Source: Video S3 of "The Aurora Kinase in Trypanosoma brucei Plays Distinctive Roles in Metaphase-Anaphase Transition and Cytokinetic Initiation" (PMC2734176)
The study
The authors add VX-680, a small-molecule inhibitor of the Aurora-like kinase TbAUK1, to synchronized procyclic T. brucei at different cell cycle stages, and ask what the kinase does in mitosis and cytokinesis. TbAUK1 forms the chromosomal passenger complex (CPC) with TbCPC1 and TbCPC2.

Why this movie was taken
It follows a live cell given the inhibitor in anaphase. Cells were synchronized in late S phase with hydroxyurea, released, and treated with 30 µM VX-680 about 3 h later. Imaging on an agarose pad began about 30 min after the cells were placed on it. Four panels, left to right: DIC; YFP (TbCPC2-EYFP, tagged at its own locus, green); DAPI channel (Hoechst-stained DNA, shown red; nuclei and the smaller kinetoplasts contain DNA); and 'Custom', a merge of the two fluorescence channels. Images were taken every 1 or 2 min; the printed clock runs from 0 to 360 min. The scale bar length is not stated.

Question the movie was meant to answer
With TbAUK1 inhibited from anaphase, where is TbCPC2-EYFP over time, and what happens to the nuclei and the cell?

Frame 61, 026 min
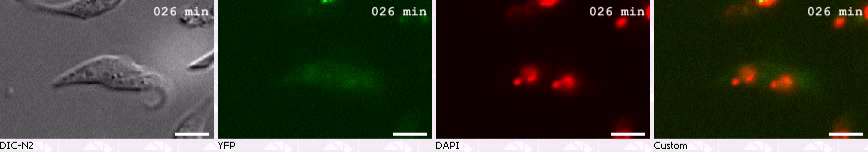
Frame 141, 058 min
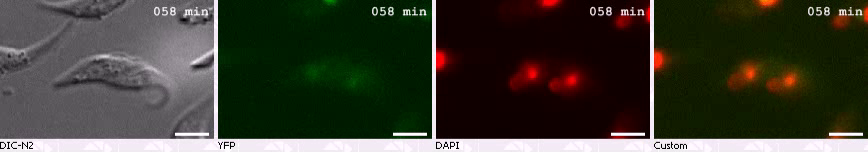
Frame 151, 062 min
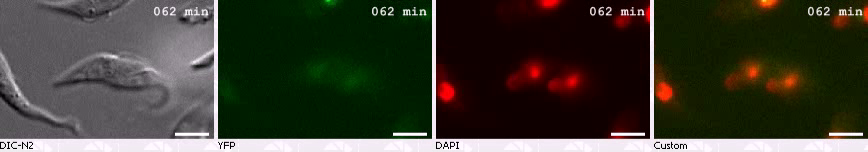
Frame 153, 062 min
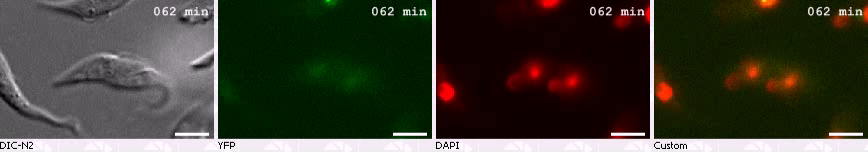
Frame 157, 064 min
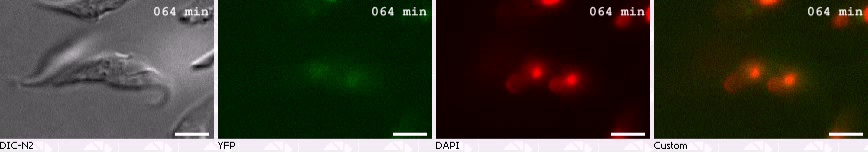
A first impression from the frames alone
TbCPC2 returns to both daughter nuclei and stays for hours instead of disappearing. Frames: after the haze, two weak TbCPC2 patches match the two DNA masses from about 30 min and remain visible, fading, to 360 min. Other work cited in the notes reports no detectable CPC in G1 cells. Inference: without kinase activity the complex may default to nuclear import and escape its normal post-division removal, or the cell may never enter a state in which it is degraded. Nuclear residence could be a cause of the missing cortical pool or just its consequence.

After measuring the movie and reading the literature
Passenger protein refills both nuclei without kinase activity
In one filmed trypanosome whose Aurora kinase is blocked mid-division, a partner protein leaves the spindle middle, spreads through the cell without measurable loss and then collects in both nuclei, as the source paper already reports, while an untreated dividing cell also shows weak signal in both its daughter nuclei.

No untagged control, turnover test or import test is available, so the cause of this nuclear signal is untested. What follows rests on one inhibited cell.

The chromosomal passenger complex normally leaves the spindle midzone of a dividing trypanosome for the cell surface, where it starts cytokinesis. In this cell, inhibited in anaphase, the midzone spot dissolves between f29 and f43. Its light reappears in the rest of the cell: the outside signal rises from about 42,000 to 65,000 units while the total stays at 63,000-68,000. The spot is clipped, so a modest loss could be hidden. Both nuclei (2 of 2) then rise from cytosol level to about twice it by f200-300, and both fade slowly to the end. A stricter comparison with cell pixels beside each nucleus gives 1.1-1.2 before release and 2.1-3.5 from f121 on.

Some measurements go against the simple reading. Nuclear YFP and Hoechst rise together before f77 (r = 0.93-0.97), and two brightly stained neighbours in Video S2 show similar late nuclear excess. Kinetoplasts with equal stain stay dark in YFP, so stain leakage is not the sole cause. The late signal, however, may be partly leakage, and much of its fade may be bleaching.

The reader's inference has two parts. Nuclear uptake as a default fits the order of events: the haze comes before the nuclei, so nuclear uptake did not empty the midzone. Escape from normal removal is untested. Video S1 weakens it: in the one untreated dividing cell both daughter nuclei, and two neighbouring nuclei, are enriched about two- to four-fold. This comes near the reader's own refuting condition, but the tag is TbCPC1 and the display scale differs, so amounts cannot be compared. The paper's fixed G1 cells look empty and its inhibited binucleate cells bright, so a real difference in amount remains possible.

The finding is in the source paper: abstract, Results, Fig 4, Fig S6 and this movie's legend all state the return to both nuclei without division. Fig 3 adds that such binucleate cells are about 30% of that culture. A later study found the kinase in the nucleolus of about 28% of binucleate cells under another inhibitor.

What is left is small: a flat total during release (1 cell), weak nuclear signal in an untreated division (1 cell), and a faint, brief patch near the anterior end (1 cell), which is only a lead.

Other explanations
1. Escape from G1 degradation: about 30% as a contributor. For: fixed control G1 cells look empty (S2, S7) while inhibited 2N2K cells are bright (S6). Against: S1 daughters are not empty. No turnover test.
2. Re-entry into S/G2 without division, with new protein: plausible for the bright puncta in S6 at 6-8 h. Against it early: nuclei fill by f61-80 with a flat total.
3. Hoechst bleed-through: about 5% as sole cause, about 20% as a contributor to the late signal. For: r = 0.93-0.97 with Hoechst before f77; in S2 two neighbour nuclei brighten to ratios 2.6-3.9 as their Hoechst nears 200, while a third at 159-174 stays at 0.7-0.8. Against: kinetoplasts; nuclear YFP falls after f300 while Hoechst stays high, though that display is saturated.
4. Bleaching explains the fade: likely in part. The S2 plate's thresholded nuclear mean drops 72 to 40 over the same time, but the peak is clipped, so no correction was made.
5. Agarose stress: unlikely for the nuclear return, since fixed cells never on the pad repeat it.

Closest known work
Nearest: PMC2734176 (source, opened), the same result in text, figures and this movie's legend. Left as new: only the flat total during release and the weak nuclear signal in one untreated S1 cell.
PMC9532997 (opened, passages): Hesperadin 2 h; about 28% of 2N2K cells lost CIF1 at the new FAZ tip and in those TbAUK1 was in the nucleolus. Same: nuclear return of a CPC subunit. Differs: kinase subunit, fixed cells, nucleolar.
PMC2396291 (opened, passages): untreated; G1 and S cells lack detectable HA-tagged TbCPC1/2/AUK1; KIN-A/B do return to nuclei in anaphase B.
PMC2583928 (opened, passages): live untreated TbCPC1-EYFP; TLK1 loss gives diffuse nuclear CPC in 1N2K cells.
PMC10827227 (opened, passages): analogue-sensitive AUK1, metaphase arrest; an AUK1-negative 2K2N cell read as G1 re-entry, a different outcome.
PMC10987093 (opened, keyword passages only): nothing directly relevant returned.
PMC7337490 (abstract only): a lead.

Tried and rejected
Cell thickness as the cause: rejected by the strict local test. Bleed-through as sole cause: rejected by kinetoplasts, but not as a late contributor. Loss at release: no loss seen, within the limit of a clipped spot. Splicing: duplicated display frames only, 340 of 450 decoded frames distinct. Bleaching correction from S2: dropped, clipped. Subnuclear position: not resolvable. S1 frames with the cortical spot beside a nucleus (f601 and f781 upper; f1036 and f1096 lower) are contaminated; f901, f1171 and f1231 are cleaner.

